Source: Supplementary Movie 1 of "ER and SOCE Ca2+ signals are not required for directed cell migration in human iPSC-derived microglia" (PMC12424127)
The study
The authors grow microglia from human induced pluripotent stem cells, expose them to purinergic stimuli that mimic injury cues, and use drugs and gene editing to test whether calcium signalling has a role in cell migration.

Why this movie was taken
It is a feasibility experiment for imaging cell movement and intracellular calcium together. The cells express Salsa6f, a ratiometric calcium reporter made of GCaMP6f (green, brighter when calcium rises) and tdTomato (red, the calcium-independent reference). In the general method, cells sit on fibronectin-coated glass at 37 °C under a 10x objective, and a glass pipette at the centre of the field delivers short puffs of 50 µM ADP (0.5 Hz, 20 ms each) after a 2 to 5 min baseline. The pipette is not labelled in the frames, and it is not stated whether the baseline is included here or when the puffs start. Single merged panel. The printed clock runs from 0.00 to 29.90 min over 372 frames, about 4.8 s apart (the legend gives acquisition as 0.3 Hz). Scale bar 100 µm.

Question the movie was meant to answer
Can cell movement and calcium be followed together over a long period, and what does each do over time and across the field when ADP is delivered?

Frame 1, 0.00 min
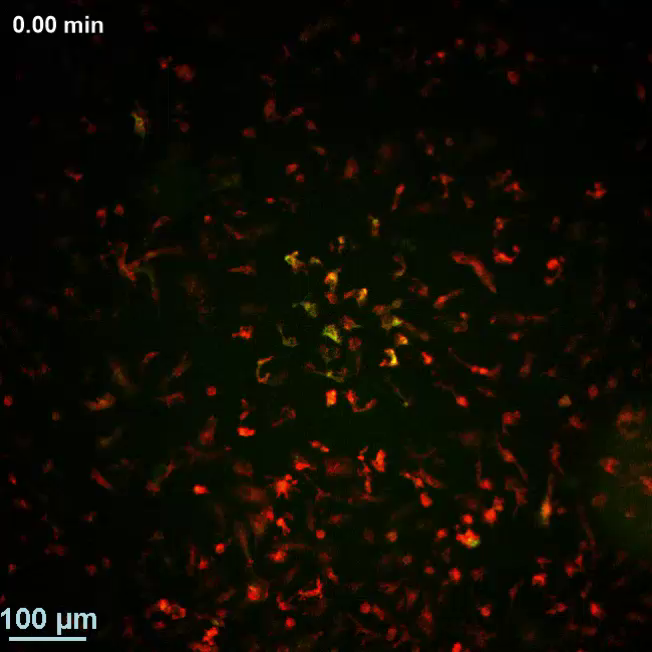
These human iPSC-derived microglia are migratory immune cells that read nucleotides leaking from damaged cells as an injury cue. In microglia generally, ADP acts on P2Y receptors, chiefly Gi-coupled P2Y12. These can drive phospholipase C to make IP3, which releases calcium from the endoplasmic reticulum; emptied stores then open STIM-gated Orai channels that sustain the rise. Parallel signalling through PI3K and Rac remodels actin, so cells extend processes and move up the gradient. A central ADP source should set up such a gradient, steepened by diffusion and enzymatic breakdown, and the experiment asks how calcium and movement develop within it.

Calcium is already uneven. Most microglia are at low calcium, showing mainly tdTomato, but a cluster within roughly 100 µm of the centre has high GCaMP6f relative to tdTomato. Only a few distant cells match them, probably through spontaneous activity. The central cluster fits ADP already arriving there, by puffing or by pipette leak, though mechanical disturbance from the pipette could do the same; one frame cannot decide. The cells range from rounded to elongated with long processes, with no clear common orientation toward the centre and no dense gathering there, so any directed migration is at most just starting.

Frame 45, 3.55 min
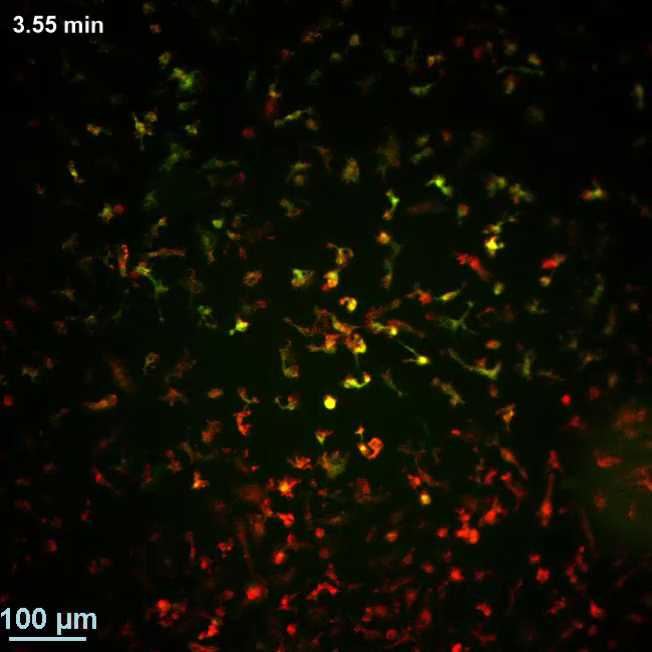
The microglia meet ADP in two stages. Before any burst, cells within about 150 µm of the centre already crawl inward at roughly 4 µm per minute, while cells beyond 250 µm show no net advance and the early central calcium fades. That fits a weak ADP leak guiding nearby cells with little calcium.

At 2.10 min a calcium front breaks out. GCaMP6f rises relative to tdTomato almost at once within about 150 µm, then at 200 µm by 2.18 and 325 µm by about 2.3 min in one half of the field. Cells farther out on one flank respond only near 3 min, and the densest cells opposite mostly stay low beyond 250 µm. Puffing therefore probably began here. A front near 15 µm per second outruns what diffusion should manage, so the puff jet probably carried ADP outward, preferentially one way. ATP relayed between cells could add to it, as in BV-2 microglia, where nucleotides carry calcium waves (PMC5553643).

The abrupt onset suits IP3-driven store release. Outer cells peak a second time at about 3.3–3.7 min, while several central cells are already recovering, so clearance is quickest near the source. Central cells now touch in a loose cluster; nearby movement therefore began before the burst.

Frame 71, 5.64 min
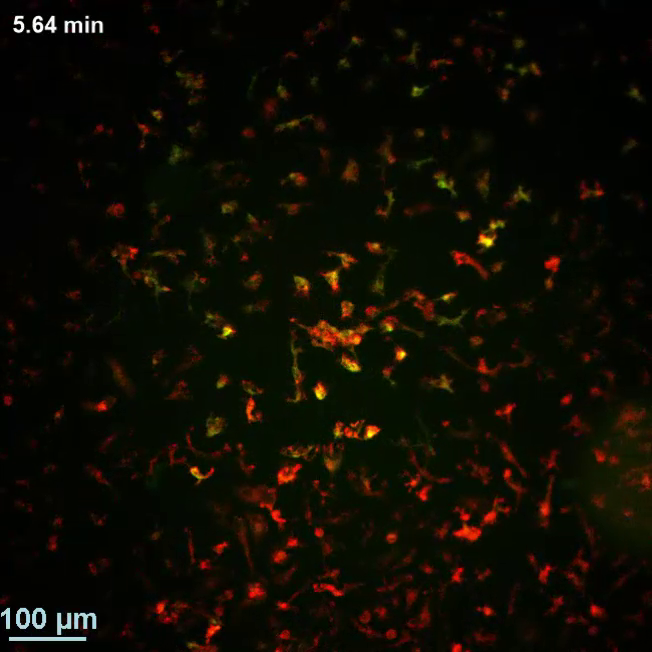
The microglia are settling from a calcium burst to a raised plateau while recruitment builds. Across the half of the field that fired, GCaMP6f falls relative to tdTomato until about 5 min, then levels off with around half of the rise remaining, instead of returning to the level before the burst. In these human microglia ADP is known to give a peak followed by a sustained phase that depends partly on Orai1 (PMC8906810). Continuing puffs and store-operated entry could therefore explain the plateau, with pumps and receptor desensitisation setting its height.

Movement strengthens over the same minutes. A cell beside the central cluster, already pointing a thin process at it, brings its body about 30 µm inward along that line while its calcium declines. The rounded high-calcium cell elongates and shifts roughly 15–20 µm toward the centre, and the curved cell below the cluster shortens and closes in. The cluster itself packs into a tight, mostly low-calcium mass. Peak calcium is not needed for movement, and Gi–PI3K–Rac signalling could carry it while the ADP gradient sets direction. Contact or cues from clustered cells could also attract neighbours. Farther cells in the responding half join weakly, drifting inward at about 1.5 µm per minute even beyond 250 µm, while the quiet half at that distance barely moves.

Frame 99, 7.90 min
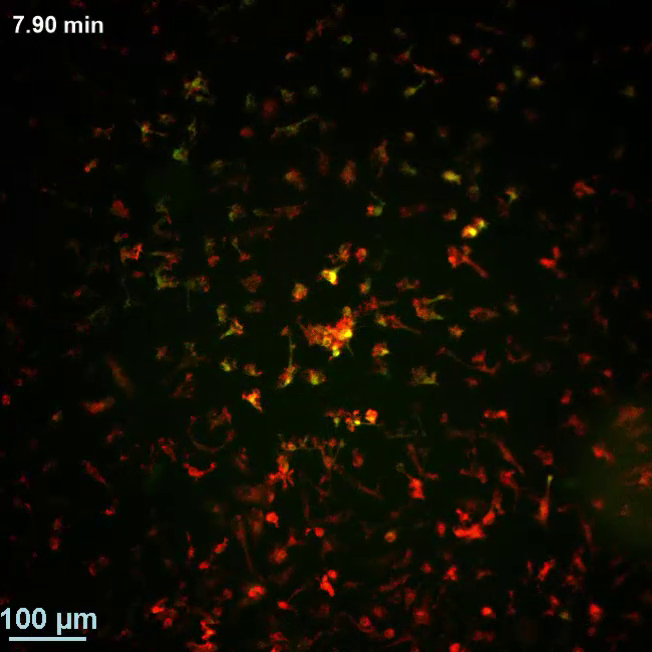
Recruitment now reaches well beyond the cluster's immediate neighbours. Microglia on several sides within roughly 150 µm move inward, some by 15–30 µm in just over two minutes, and cells at 150–250 µm follow at about 2–4 µm per minute. In the responding half even cells beyond 250 µm creep inward, whereas the dense half at that distance scarcely moves. Because cells converge from different directions, this looks like chemotaxis rather than field drift, and its reach broadly matches the area where calcium rose. The curved cell below the cluster contracts and joins it by about 6.8 min, and the gap to the cell just above closes. Adhesion or signals between clustered cells could reinforce ADP attraction.

The shared calcium plateau persists, which fits continued ADP delivery and store-operated entry. Local, asynchronous rises ride on it: from about 7.2 min, GCaMP6f climbs relative to tdTomato at the cluster's edge and in a triangular cell above it. These cells probably refill stores and fire again under repeated puffs, though ATP released within the cluster could contribute. The triangular cell barely advances while its calcium is high, whereas several low-calcium neighbours move inward. Calcium may therefore restrain movement or mark arrival, but a few cells cannot establish this.

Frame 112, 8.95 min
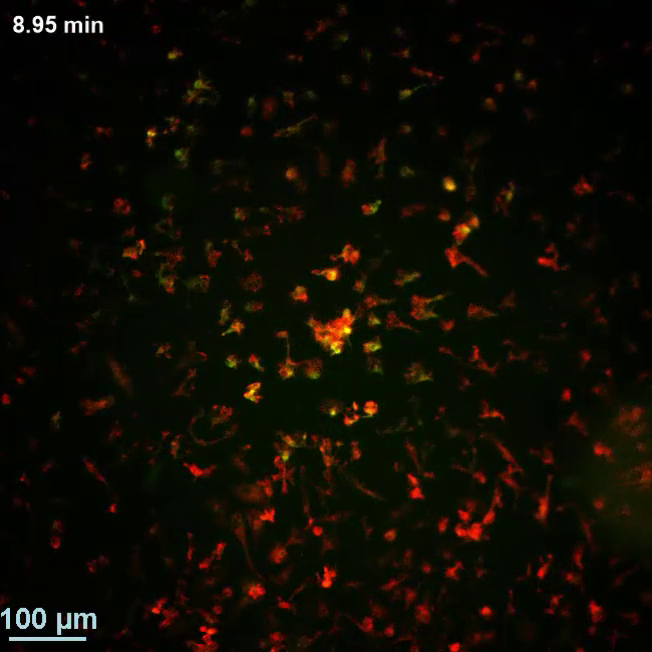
Recruitment continues while the cells already gathered pull together. The central cluster draws in its trailing flank to form a denser mass, probably through actomyosin contraction and adhesion. Neighbours below and beside it, out to roughly 100 µm, step up to about 10 µm inward in this minute. Two of those below also become linked by a process.

Calcium and movement remain loosely coupled. The triangular cell loses GCaMP6f relative to tdTomato and withdraws its outward process, but sends a new one sideways without advancing. Neighbours beside the cluster move inward with GCaMP6f still moderately raised. This weakens my suggestion that high calcium restrains movement.

The neighbours carry relatively more GCaMP6f on the side facing away from the cluster. Since about 5.6 min the offset from tdTomato has averaged about 2 µm in cells 50–110 µm out and just under 1 µm at 110–200 µm, against about 0.8 and zero before the burst. In other migrating cells, higher rear calcium aids contraction and detachment. Both colours belong to one fused reporter, so uneven expression is a poor explanation, though trapped tdTomato could still contribute. About 150 µm below the cluster, isolated cells flare briefly out of step, while the dense half beyond 250 µm still shows no mass advance.

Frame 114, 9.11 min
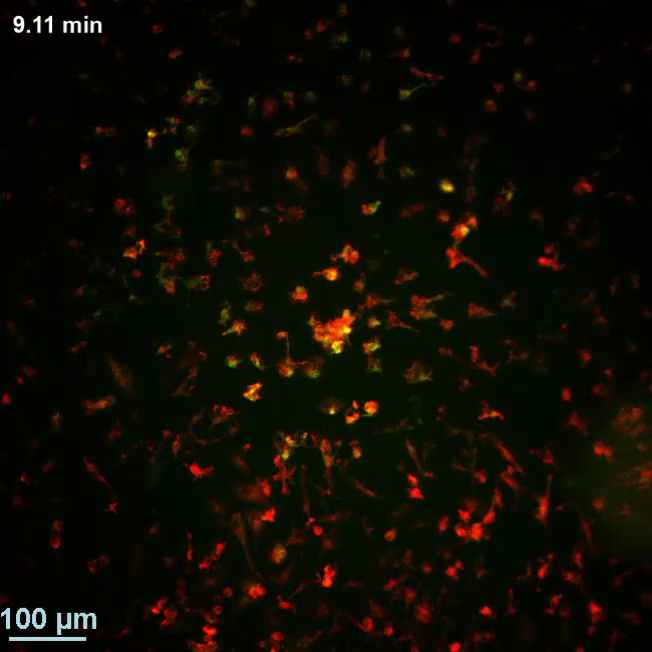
Over these ten seconds the microglia mostly hold their state, as expected for crawling cells: even the fastest, near 10 µm per minute, would advance only a micrometre or two. No new recruitment is resolved, and the cluster keeps the same outline and area, so contraction of its trailing flank is too slow to see here. A brief lift of tdTomato across the whole field at 9.03 min is not a calcium fall.

Calcium can change faster. About 300 µm below the cluster, in the dense, mostly quiet half, one rounded cell gains GCaMP6f relative to tdTomato by 9.11 min while its neighbours stay low and it does not move. A solitary rise suggests a spontaneous or locally triggered store release, rather than an advancing ADP front, and shows that at least some cells there can still signal. It appears only at the end of this step, so its duration is unknown. The two bright cells on the cluster's margin remain high, consistent with sustained entry or repeated release.

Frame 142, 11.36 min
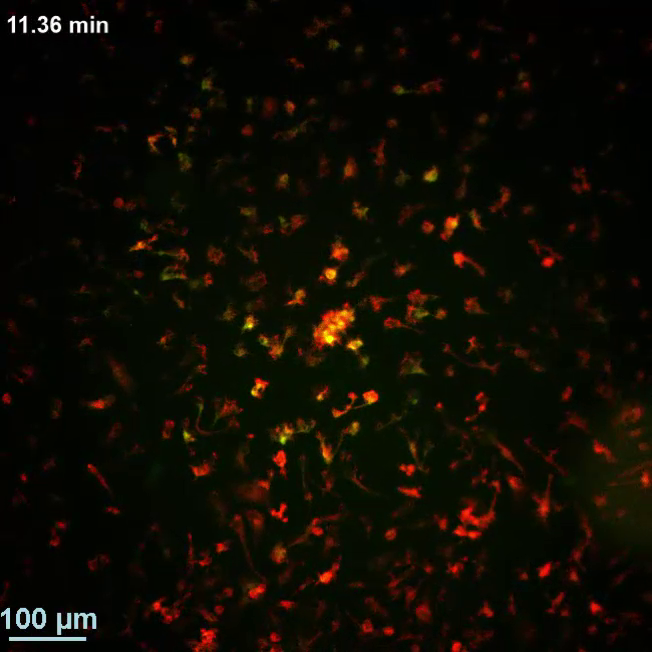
The gathered microglia are tightening while a sustained calcium rise spreads through them. The central cluster pulls in its outer arm and a high-calcium cell at its lower margin, becoming a compact oval, probably through contraction and adhesion. From about 9.8–10.2 min, GCaMP6f rises relative to tdTomato across several clustered cells and stays raised. Renewed store release with Orai entry could explain this, as could ATP shared between crowded cells, though stacked bright cells can distort the merged colour.

Recruitment continues at about 10 µm per minute. A cell beside the cluster and one on the opposite side each approach by roughly 20 µm with GCaMP6f still raised, further weakening the idea that high calcium restrains movement. Recruitment is selective: one body below the cluster retracts along its process without nearing the cluster.

In the dense quiet half, an elongated cell flares around 10.64 min and is low again by 10.96 min, without advancing. An isolated pulse there evidently does not suffice for recruitment.

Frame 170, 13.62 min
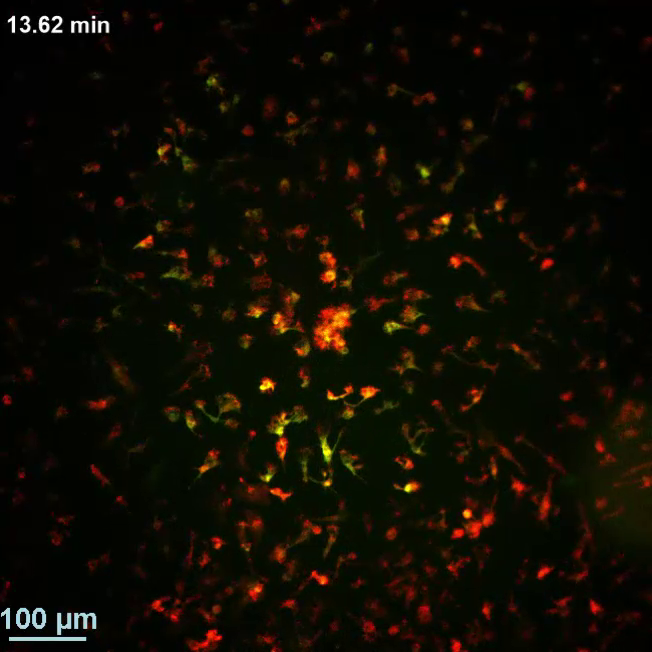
Calcium signalling now extends into microglia that were mostly quiet, on top of the plateau elsewhere. From about 12.0 min, cells roughly 150–250 µm below the cluster gain GCaMP6f relative to tdTomato one after another, and an elongated cell becomes especially bright by 13.62 min, when the rise peaks. This staggered recruitment differs from the front that opened the response. ADP accumulating slowly to threshold against enzymatic breakdown could explain it, as could ATP relayed between cells. Beyond about 300 µm on that side, most cells stay low.

Movement follows in part: at the edge of that region, one cell flares repeatedly from about 12.2 to 12.9 min, loses the signal and ends about 25 µm nearer the centre, while a low-calcium neighbour also advances. The brightest elongated cell hardly moves, so calcium amplitude in one cell does not predict its displacement.

The cluster absorbs its lower neighbours, and cells beside and above it draw into smaller groups, suggesting that adhesion or local cues supplement ADP. GCaMP6f now eases across parts of the cluster, so the rise I called sustained was temporary in at least some cells.

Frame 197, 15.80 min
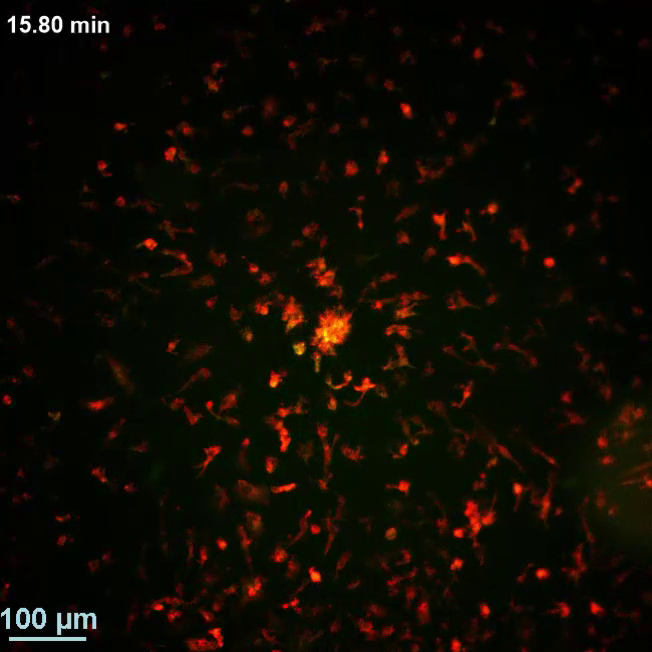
The microglia lose their shared calcium signal, probably because ADP delivery stops. The late rise below the cluster ebbs slowly from 13.6 min. Then, from about 14.8 to 15.3 min, GCaMP6f drops relative to tdTomato on all sides, from near the cluster to beyond 400 µm in the responding half, ending a plateau held since the first burst and returning most cells to their level before it. Desensitisation cell by cell would hardly be so synchronous. tdTomato shows no matching drop, and the cluster's calcium climbs again by 15.8 min, so bleaching or dimmer illumination is unlikely. A blocked or emptied pipette would look the same as a deliberate stop.

One elongated cell about 200 µm away keeps pulsing about every 30 s straight through the fall (14.59, 15.07 and 15.55 min), so its oscillator can run with little ADP.

Movement changes with calcium, but by distance. Below the cluster, one cell travels about 25 µm to its edge and the process-linked pair approaches by roughly 15 µm. Beyond 150 µm, however, the inward creep of about 2–3 µm per minute in the responding cells stops within about a minute. The outer cells apparently needed the ADP signal, whereas the inner ones may follow residual ADP or a cue from the cluster.

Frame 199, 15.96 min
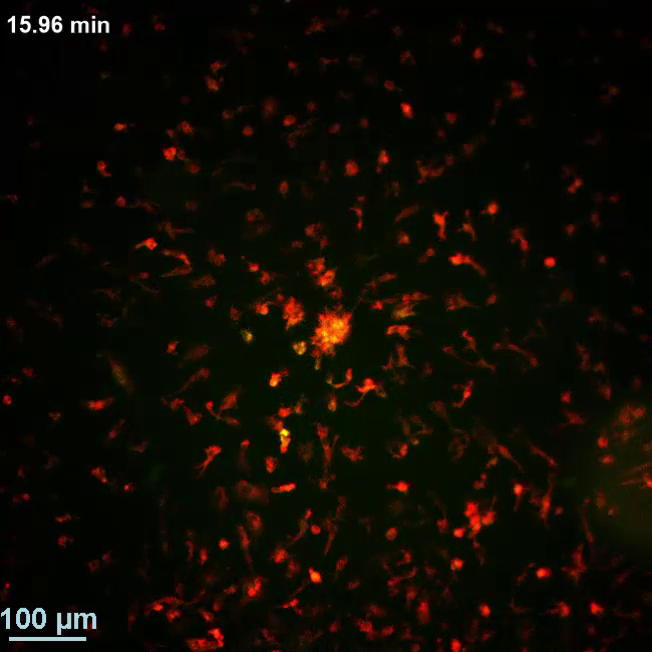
Over these ten seconds the microglia keep signalling one by one after their shared episode ended, which fits each cell refilling its stores and crossing its own release threshold rather than following a new ADP front. About 150 µm below the cluster, an elongated cell or closely apposed pair fires between 15.88 and 15.96 min. GCaMP6f rises sharply relative to tdTomato, most strongly at the end nearer the cluster, while adjacent cells stay low. That polarity could mean release began on the side facing ADP, but a separate cell at that end, or uneven tdTomato, would look the same.

A small rounded cell about 110 µm to the side climbs more gradually, while the group between it and the cluster loses GCaMP6f along its lower edge. The cluster stays raised overall, though its brightest spot eases, so its member cells are probably cycling individually. Bodies barely move, as expected at roughly 10 µm per minute, so neither rise can yet be linked to migration.

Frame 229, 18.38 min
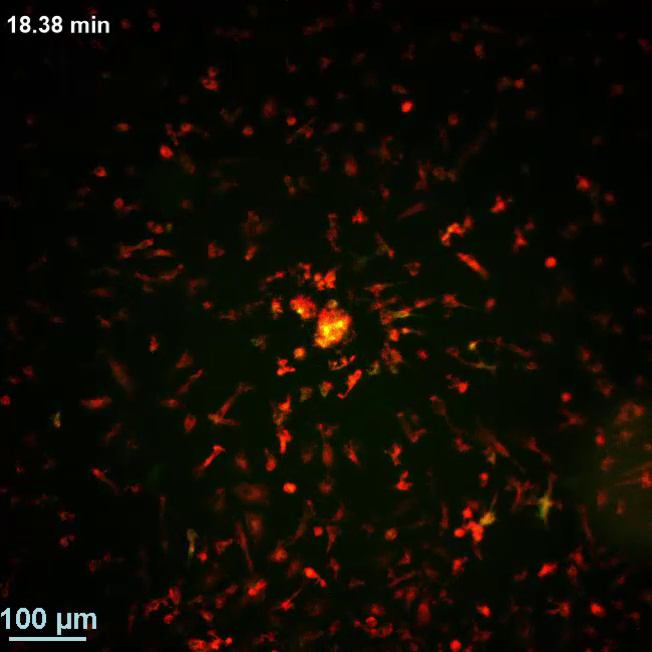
Recruitment has contracted to the cells nearest the cluster. Beyond 150 µm the microglia drift back outward at about 1 µm per minute and crawl more slowly than before the shared calcium signal ended, on both sides of the cluster, so this is not field drift. Within 100 µm cells keep arriving at about 2–6 µm per minute on average. Below the cluster, the curved cell and one of the process-linked pair advance about 20–25 µm, both mainly at low calcium, and the small rounded cell to the side flattens and moves inward as its calcium falls. The neighbouring group compacts and nearly touches the cluster. Many cells on the opposite side lie radially with processes aimed inward, suggesting a short-range gradient of residual ADP or a cluster-derived cue.

The rear bias of GCaMP6f has also gone in cells beyond about 110 µm, as if it required the ADP signal.

The elongated cell or pair 150 µm below fires repeatedly between 15.96 and 17.57 min, about 10–30 s apart, with little net advance; more than one cell may contribute. Such pulses fit repeated store release and refilling. The cluster's calcium rises and stays high as it rounds up, perhaps through shared ATP, though stacking exaggerates its brightness. At 18.38 min a few cells beyond 300 µm brighten, too scattered to indicate a wave.

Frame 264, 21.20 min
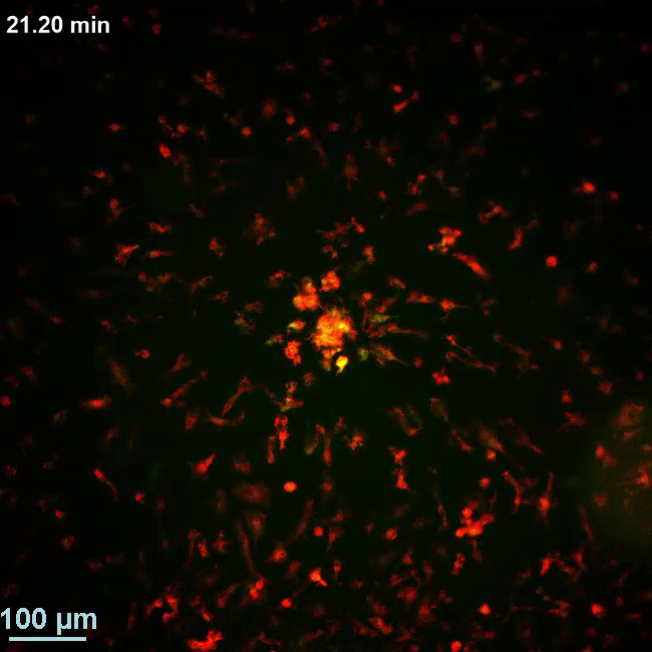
Microglia within about 150 µm keep closing on the cluster, at roughly 3–5 µm per minute on average and up to 10 in the fastest cells, which suggests they still read a cue centred there. Cells farther out have stopped retreating but show almost no net approach, so that cue is short-ranged. The radially aligned cells on one side advance about 20 µm with their leading processes reaching the cluster's edge. The linked pair below reaches the cluster's lower margin.

The elongated cell below moves about 25 µm inward at low to moderate calcium, and GCaMP6f then jumps relative to tdTomato only by 21.20 min, near the cluster. A steep local rise in ADP, or ATP from clustered cells, could trigger this. Another cell travels about 30 µm with raised calcium, strongest at its rear, fitting the rear-contraction idea, although an overlapping cell could mimic that polarity.

Merging is not one-way: the group I described as nearly touching the cluster draws back about 10 µm and joins cells above it, so local adhesion probably competes with central attraction. The cluster's calcium remains raised but more evenly spread, while most of the distant brightening has faded.

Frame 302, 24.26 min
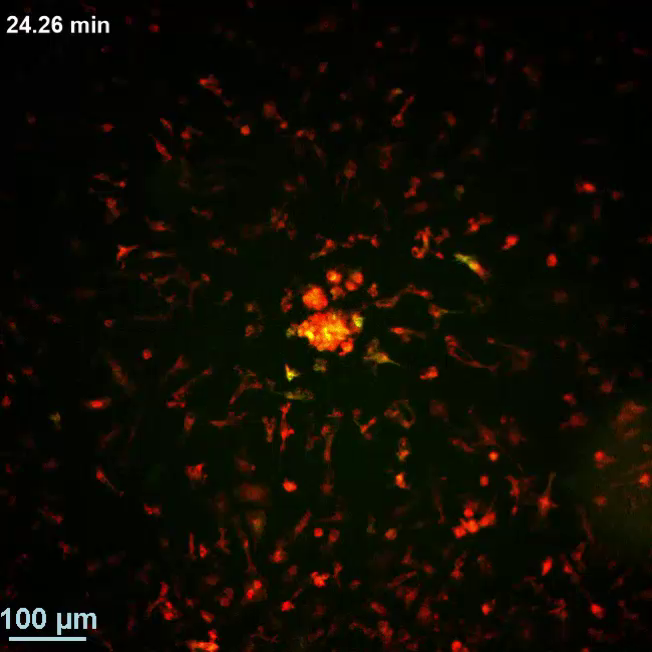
The microglia at the aggregate's border are now being absorbed into it, and calcium often flares around docking. Two flanking cells or groups travel roughly 15–20 µm inward, one gaining GCaMP6f relative to tdTomato near 22.25 min, and have merged by about 23.2. The cell that flared at 21.20 min loses its signal as it docks below, while one on the opposite flank advances about 25 µm with GCaMP6f still raised. A strong contact-zone cue, such as ADP or ATP from clustered cells, could explain these rises, but calcium level still does not dictate speed.

The satellite group rounds up and returns about 10 µm toward the aggregate, so its earlier withdrawal was temporary. Another cell joins the cells beside it, fitting local attraction or adhesion.

About 200 µm away, the elongated pulsing cell fires seven times in these three minutes (among them 22.73, 23.21, 23.69 and 24.26 min), usually about 30 s apart and each for about one frame, with only a few micrometres of displacement. Such a regular rhythm, long after the shared response ended, fits an internal cycle of store release and refilling, and shows that oscillation alone does not produce migration.

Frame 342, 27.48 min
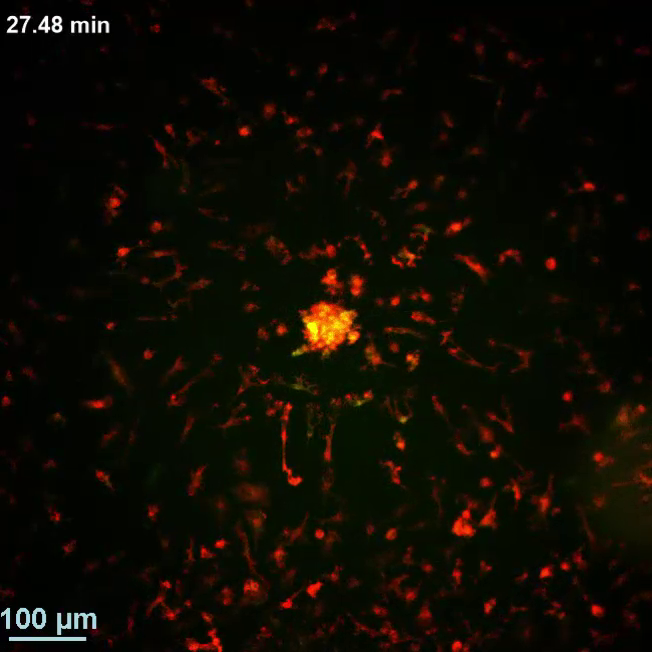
The aggregate is now recruiting by fusion of groups as well as single cells. The satellite group above it touches by 24.8 min and is absorbed by about 25.9, and the whole rounds into one compact mass, so adhesion and cortical contraction appear to win over the satellite's independence. Two small groups above remain apart.

Single-cell docking continues at up to about 10 µm per minute. The high-calcium cell below the cluster travels roughly 30 µm to its edge as GCaMP6f falls relative to tdTomato, ending with a relatively GCaMP6f-rich tail trailing outward, again compatible with rear calcium aiding detachment. A marginal cell flares near 25 min and then quiets. Clustered cells stay raised, one patch strongly, though stacking inflates this.

The elongated cell 200 µm away keeps its rhythm, pulsing at 24.90, 25.31, 25.95, 26.52 and 27.08 min while staying in place. Nearer, a radial cell about 100 µm from the cluster fires briefly at 26.68 min.

Farther below, a radial cell's strand lengthens to meet a rounded cell, spanning about 90 µm, without net inward movement; it could be a process or a stretched tether.

